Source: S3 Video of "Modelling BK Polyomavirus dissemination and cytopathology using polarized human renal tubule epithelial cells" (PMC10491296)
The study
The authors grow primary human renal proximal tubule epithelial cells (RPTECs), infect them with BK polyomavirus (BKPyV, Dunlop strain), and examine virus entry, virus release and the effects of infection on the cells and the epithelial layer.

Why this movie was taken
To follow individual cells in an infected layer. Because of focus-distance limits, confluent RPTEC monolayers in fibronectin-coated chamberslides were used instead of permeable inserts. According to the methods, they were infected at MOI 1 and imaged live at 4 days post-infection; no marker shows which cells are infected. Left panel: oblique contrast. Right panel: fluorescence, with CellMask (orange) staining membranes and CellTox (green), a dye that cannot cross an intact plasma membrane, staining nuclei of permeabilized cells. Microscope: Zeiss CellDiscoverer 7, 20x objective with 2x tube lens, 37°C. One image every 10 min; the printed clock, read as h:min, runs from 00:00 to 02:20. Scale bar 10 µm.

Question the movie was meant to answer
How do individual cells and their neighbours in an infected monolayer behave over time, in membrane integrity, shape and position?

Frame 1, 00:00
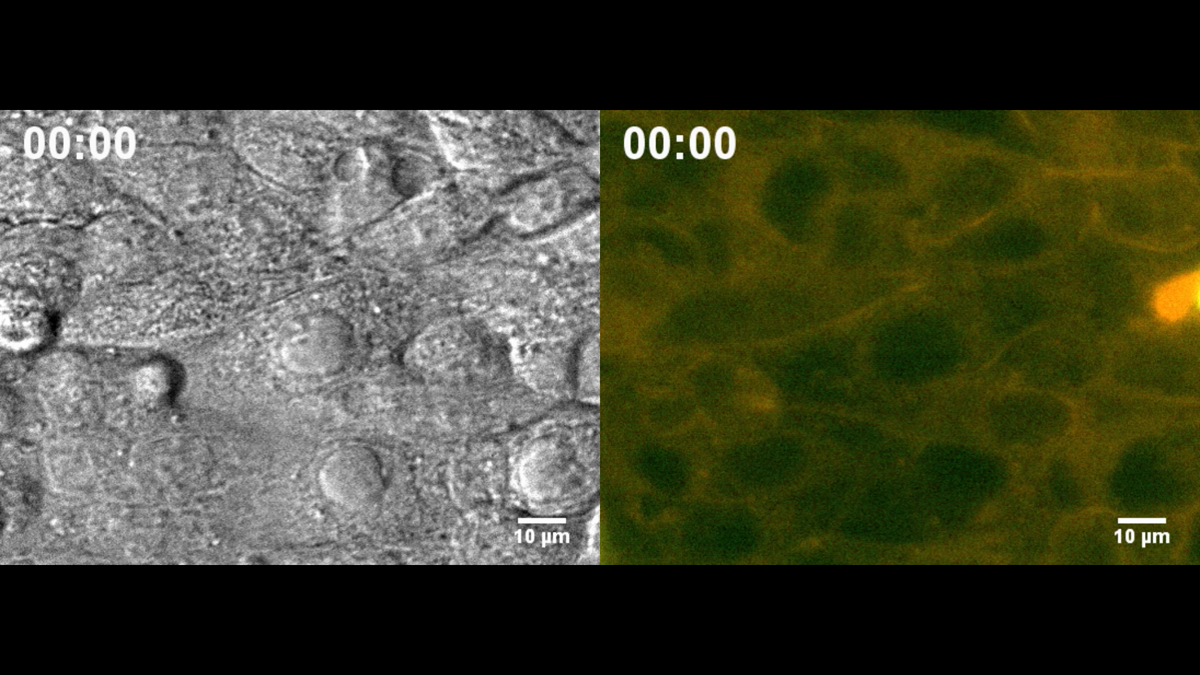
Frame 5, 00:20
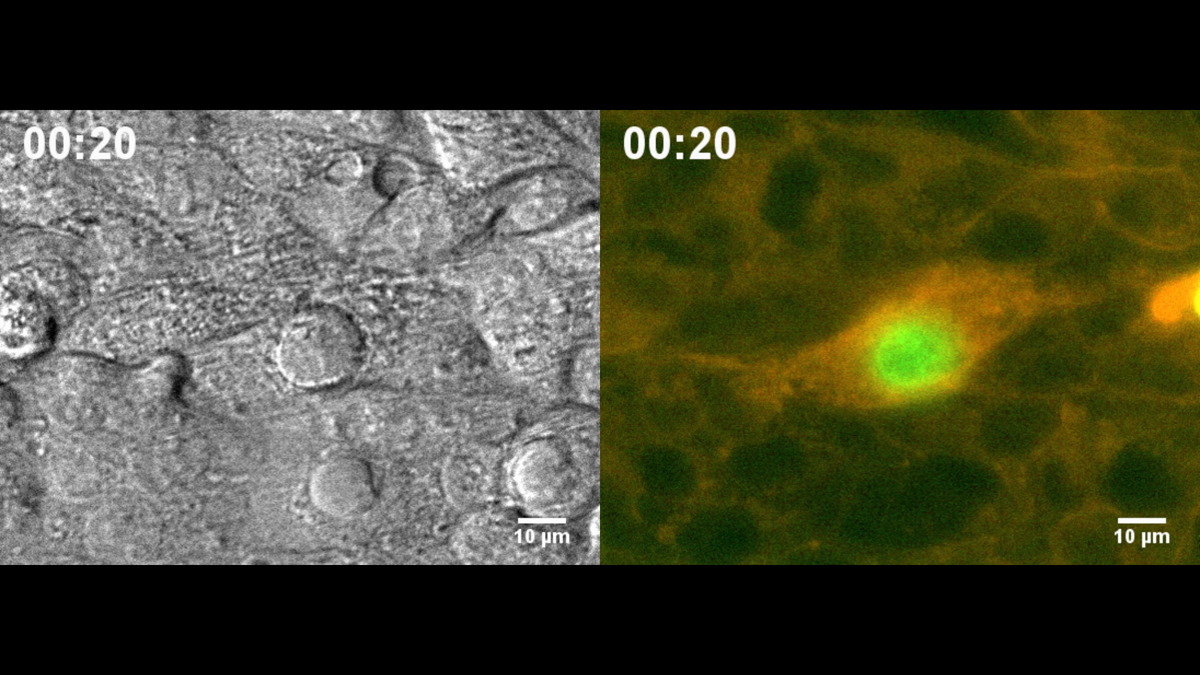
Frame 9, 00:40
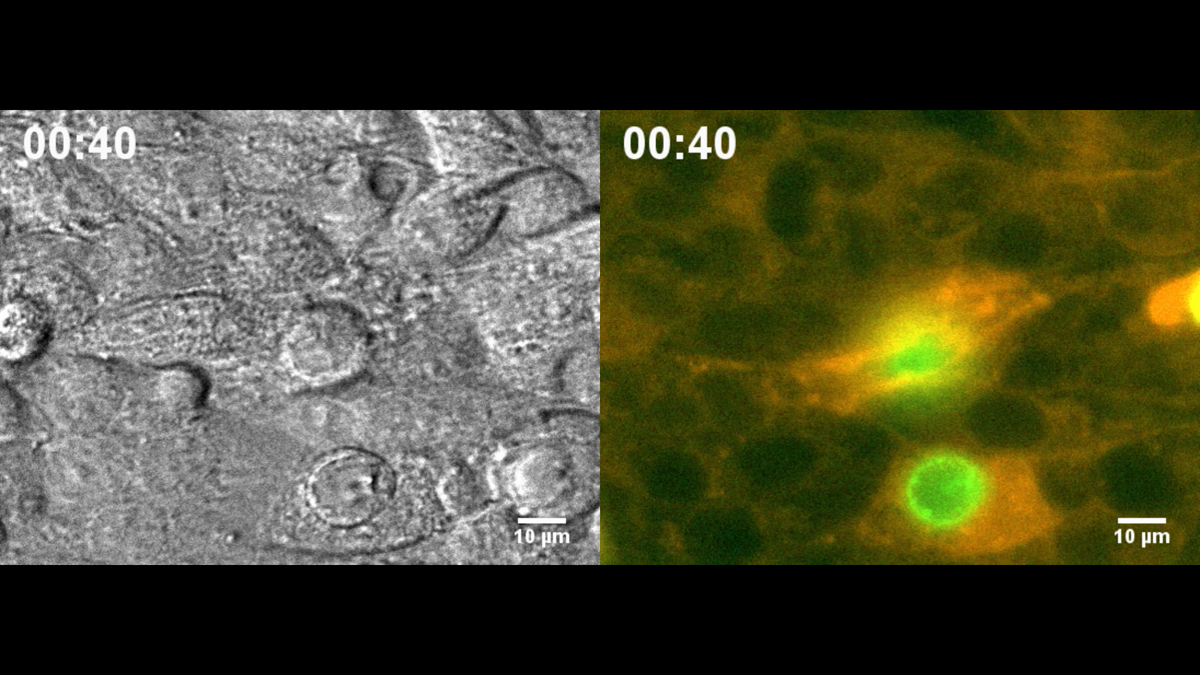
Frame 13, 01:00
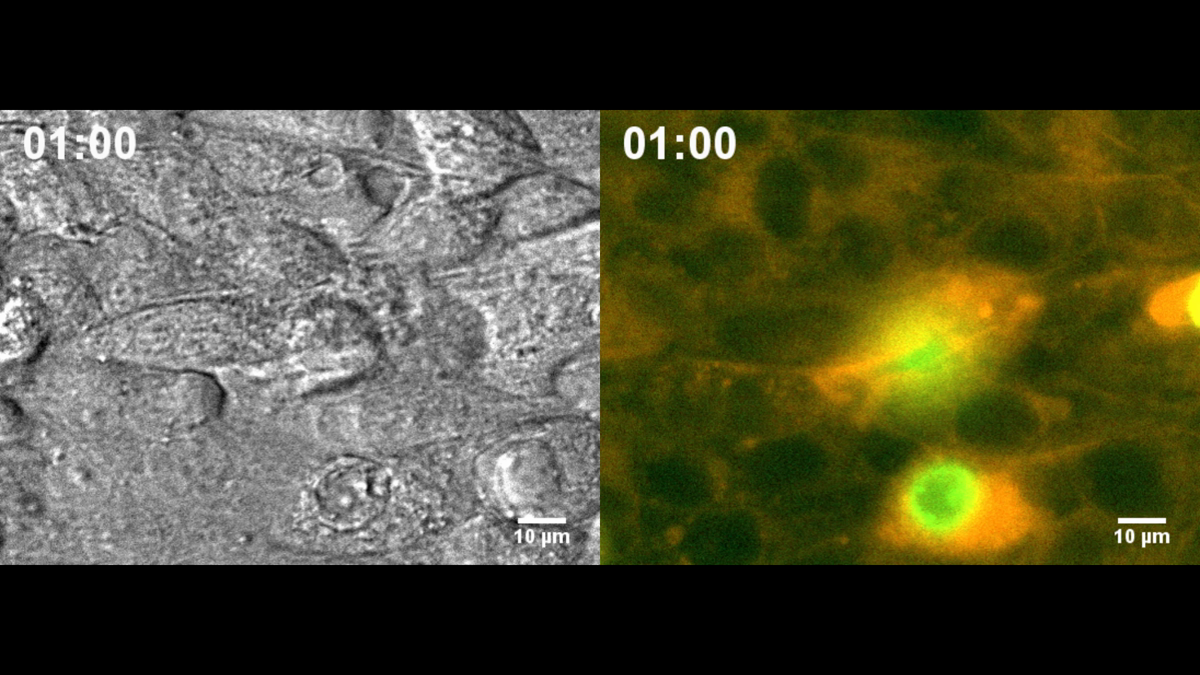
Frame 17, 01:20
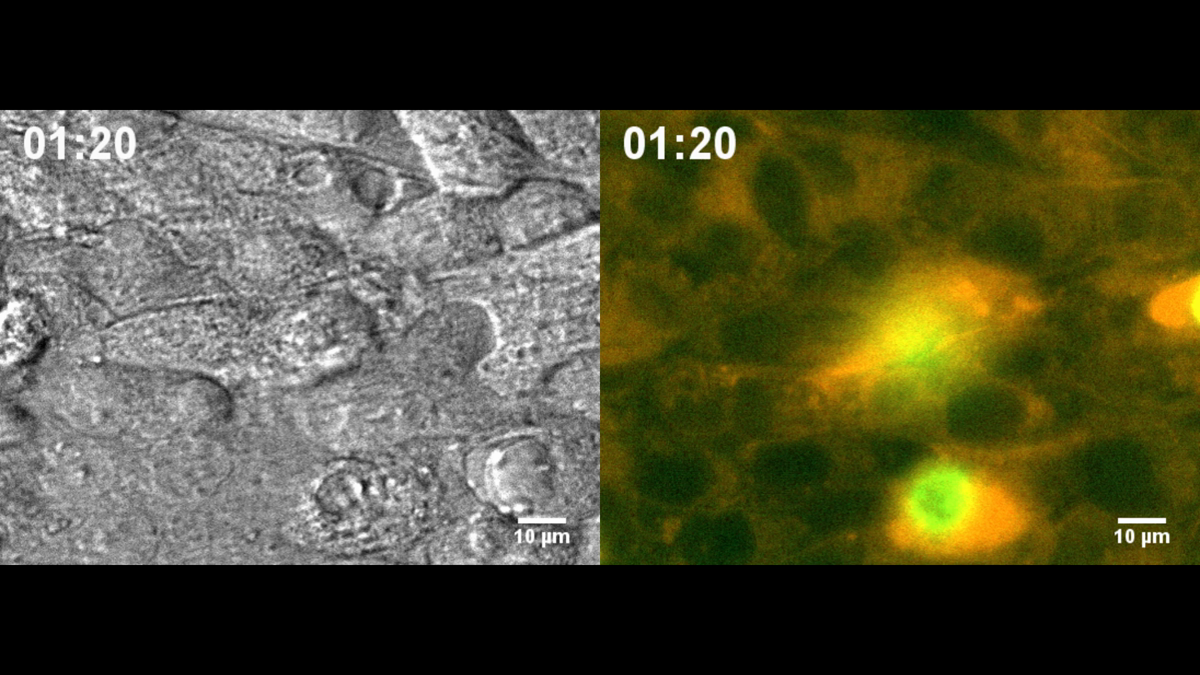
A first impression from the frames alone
Leakage appears to have two stages, with a faint-CellTox intermediate caught in both deaths. Seen: at 00:10 (first cell) and 00:30 (second cell) the nucleus is only slightly CellTox-positive while the cytoplasm is already coarsely granular and CellMask has not flooded inside. One image later CellTox is bright and CellMask fills the body. Inference: with 10-min sampling, catching this stage in both of two events suggests it lasts minutes, not seconds. That fits small or few pores and ion imbalance first, then wholesale membrane rupture. Known from other work: in some lytic deaths, early pore formation and later plasma-membrane rupture are separable steps, and rupture can depend on NINJ1. Whether BKPyV-associated lysis uses such a programme is not shown here.

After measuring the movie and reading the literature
Two dying cells stain faintly, then fully
In both cells seen dying, one picture shows a swollen nucleus only faintly stained by a dead-cell dye and the next, ten minutes later, shows it brightly stained; the pictures are too few and too far apart to tell two membrane breaks from one leak that fills slowly.

The tests that would settle this, fast imaging with two impermeant probes of different size and a block of membrane rupture, cannot be run on these files. What can be shown is narrower. Both cells that die in this movie (2 of 2) are caught once between intact and fully stained. In the central cell at 00:10 and the lower cell at 00:30 the cytoplasm looks coarse, the nucleus larger and sharply outlined, and weak CellTox lies over it; ten minutes later staining is strong and CellMask fills the body. After removing green contributed by CellMask, nuclear signal steps up by 4.3 and 13.4, against at most 3.3 in 673 unaffected changes, then reaches 118 and 107. The lower cell survives every correction tried; the central cell becomes marginal under the steepest. CellMask is not still outside: it has reached 18-50% of its later level. Enlargement and granularity were judged by eye; the automatic measures did not confirm them.

The order resembles necrotic death elsewhere: pyroptotic macrophages swell for about 13 minutes before a similar dye appears. Two-stage leakage would fit. So would one leak, because a single pore gives weak nuclear stain first while dye crosses the cytosol and loads DNA over minutes. I had argued that CellMask follows a single-phase curve, but ten spots split four for an exponential, five for a sigmoid and one tie, with clipping. The lower cell's main spot favours accelerating entry, which speaks against the simplest leak. Clipping also hides the CellTox plateau, so I claim no time constant. The study that established two stages elsewhere used dyes of different size.

Other movies do not help. S4's one cell shows no faint image (0 of 1), making 2 of 3 events at ten-minute sampling. In S1, 45 of 55 isolated onsets have nothing 30 minutes before, but its display hides faint signal. The mock movie gives no usable onset.

Fig 8A prints the first cell's intermediate image without comment. Fig 6 counts positive cells and S5 Fig shows detached ones, neither giving kinetics. A later BKPyV paper samples CellTox every 30 minutes. No retrieved paper stages membrane failure in BKPyV lysis.

Verdict: the faint stage is there, clear in one cell and marginal in the other. Swelling plus lagged loading is my preferred reading (55%), two stages the main rival (30%). NINJ1 and the viral cause are untested, since no marker identifies infected cells.

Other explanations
(1) Genuine two-stage leakage, small lesions then rupture: about 30%. For: faint then bright in 2 of 2, swelling first, accelerating CellMask entry in about half the spots. Against: the required size-graded test is absent, CellMask enters with the first CellTox, and a nuclear lag gives the same pictures. NINJ1, MLKL or gasdermin: no evidence here. (2) One abrupt rupture without lag, caught early twice by chance: about 10%. For: only two events, chosen clip, and S4's cell shows no faint image (0 of 1). Against: low joint chance (inference). (3) CellMask haze or focus change imitating faint CellTox: about 5% for both cells together, but a real possibility for the central cell alone, whose residual falls to +2.3 to +3.0 with the steepest correction. Against: lower cell survives every correction, and both residuals are nucleus-shaped. Repeated frames are excluded as the source because all 15 time points differ; a whole-field dye change because untouched nuclei stay flat.

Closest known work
Nearest: PMC6294780 (opened, passages read): pyroptotic macrophages swell by up to 50% from about 13 min before SYTOX Green positivity, then contract. Same: swelling, then nuclear dye. Differs: other cell and trigger, denser imaging. What is left as new: this order, with a faint-dye image, in 2 cells of a BKPyV-infected tubule layer. PMC5574961 (opened): one membrane pore gives lagged, minutes-long nuclear SYTOX Green filling; supplies the rival. PMC3720895 (opened): electroporated cells take up YO-PRO-1 but not propidium, swell, then rupture; a two-stage case shown with two dyes, absent here. PMC9754625 (opened): glycine or NINJ1 loss blocks rupture while ballooning persists; no virus. PMC11581322 (opened): BKPyV lysis in RPTECs with CellTox every 30 min; no staging in the passages read. PMC10987646 (NINJ1 in ferroptosis): abstract only. Searches for polyomavirus lysis or BKPyV with NINJ1 returned no paper staging permeabilisation.

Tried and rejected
My earlier argument that CellMask follows one saturating exponential, hence one leak: dropped, since 10 spots split 4 exponential, 5 sigmoid, 1 tie (the first two-spot fit already left residuals up to 8 units). A CellTox time constant or stage duration: dropped because pixels clip and only two events exist. Raw green as CellTox: replaced by residual. Automatic cytoplasm texture: not specific; automatic nuclear area: merges dark neighbouring regions before staining and did not show the by-eye enlargement in the lower cell (20.7 to 18.6 um). Unfiltered 213 S1 onsets: contaminated by neighbours, replaced by 55 isolated with controls. S2 onsets as mock control: not usable.

